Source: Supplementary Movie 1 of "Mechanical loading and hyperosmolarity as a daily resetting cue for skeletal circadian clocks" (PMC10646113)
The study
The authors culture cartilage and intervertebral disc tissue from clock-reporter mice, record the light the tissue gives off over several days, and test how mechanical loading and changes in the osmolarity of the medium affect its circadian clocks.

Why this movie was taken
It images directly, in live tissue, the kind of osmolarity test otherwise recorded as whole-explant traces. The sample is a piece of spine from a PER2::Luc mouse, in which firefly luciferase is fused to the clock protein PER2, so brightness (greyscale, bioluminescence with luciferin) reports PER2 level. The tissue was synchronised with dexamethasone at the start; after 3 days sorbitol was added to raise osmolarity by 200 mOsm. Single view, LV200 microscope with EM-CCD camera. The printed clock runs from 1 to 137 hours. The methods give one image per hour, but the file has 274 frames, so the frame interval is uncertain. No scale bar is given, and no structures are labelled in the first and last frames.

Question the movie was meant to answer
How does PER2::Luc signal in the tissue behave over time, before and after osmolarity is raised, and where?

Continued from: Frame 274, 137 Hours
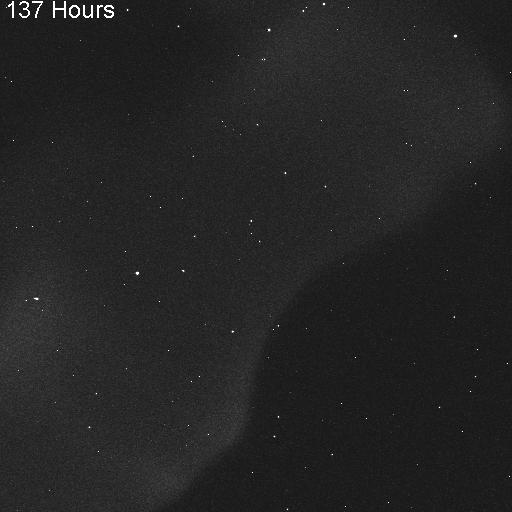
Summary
The cells of this mouse spine piece run a transcription-translation clock: BMAL1-CLOCK drives *Per2*, PER2 builds up, and PER-CRY represses *Per2* until PER2 is degraded. The movie reports only PER2; the other steps are known from other work. PER2::Luc is strongest in bands flanking two discs, probably cartilage, and later in rings around dim centres. After dexamethasone, PER2 peaks near 4-5 (vertebra; the bands saturate), 25-29 and 48-53 hours, with troughs near 17, 39-42 and 61-65. The later peaks shrink, each decline is slower than the last, and one disc lags the other by about 2 hours. At 66 hours the tissue shifts and brightens abruptly, probably marking sorbitol addition. The whole tissue then peaks together at 70-71 hours, clears PER2 steeply, bottoms out near 80-83 and rebounds strongly to 90-92. Later peaks near 113-114 and 133-137 hours are progressively weaker and locally out of step. Hyperosmotic signalling probably shifted and realigned the cells' clocks, after which the pace returned to about 23 hours.

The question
The movie answers this partly. It clearly shows damped, roughly daily PER2 rhythms in both discs and their presumed cartilage. The vertebra is dimmer but cycles almost as strongly in proportion as the later disc, though scattered light may contribute (1, 23 and 53 hours). Before the 66-hour break, peak times are spread over about 5 hours across the tissue; at 70-71 hours they coincide, and the swing from trough to peak grows from two- or three-fold to three- to seven-fold (80-92 hours), before damping again to 137. The deep trough and strong rebound support resynchrony beyond a simple gain in light. The movie cannot prove osmolarity was the cause: handling, a possible unrecorded gap and fresh luciferin coincide, the addition time is inferred, and there is no untreated control. In heart explants, removing and returning the same medium is enough to shift the clock (PMC3479129). Tissue identities are also presumed.

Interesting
1. PER2 timing differs across each disc: one side restarts first over several cycles before 66 hours, and that order survives the break in only one disc. Cell type or local environment may set phase. Moderately sure; map phase pixel by pixel, then section and stain the same tissue for annulus, nucleus and cartilage markers.

2. The lagging disc shifts more at 66 hours, its trough interval shortening to about 16-18 hours against 18-19 over most of the leading disc. A gap would lengthen both but could not remove the lag between them. The osmotic response may depend on clock phase, which would align cells. Tentative; add sorbitol or plain medium at several phases, recording without interruption.

3. At the free edge of one disc, cells pull ahead after the break, by about 1 hour at 103 hours and 3-4 hours by 133-137, with cycles of about 20-22 hours against 23 in the opposite flank. Edge cells may run faster or be stressed; the edge's retreat is mostly movement of the whole piece. Low confidence, because the signal is weak; replenish luciferin, stain for viability and compare freshly cut edges with intact ones.

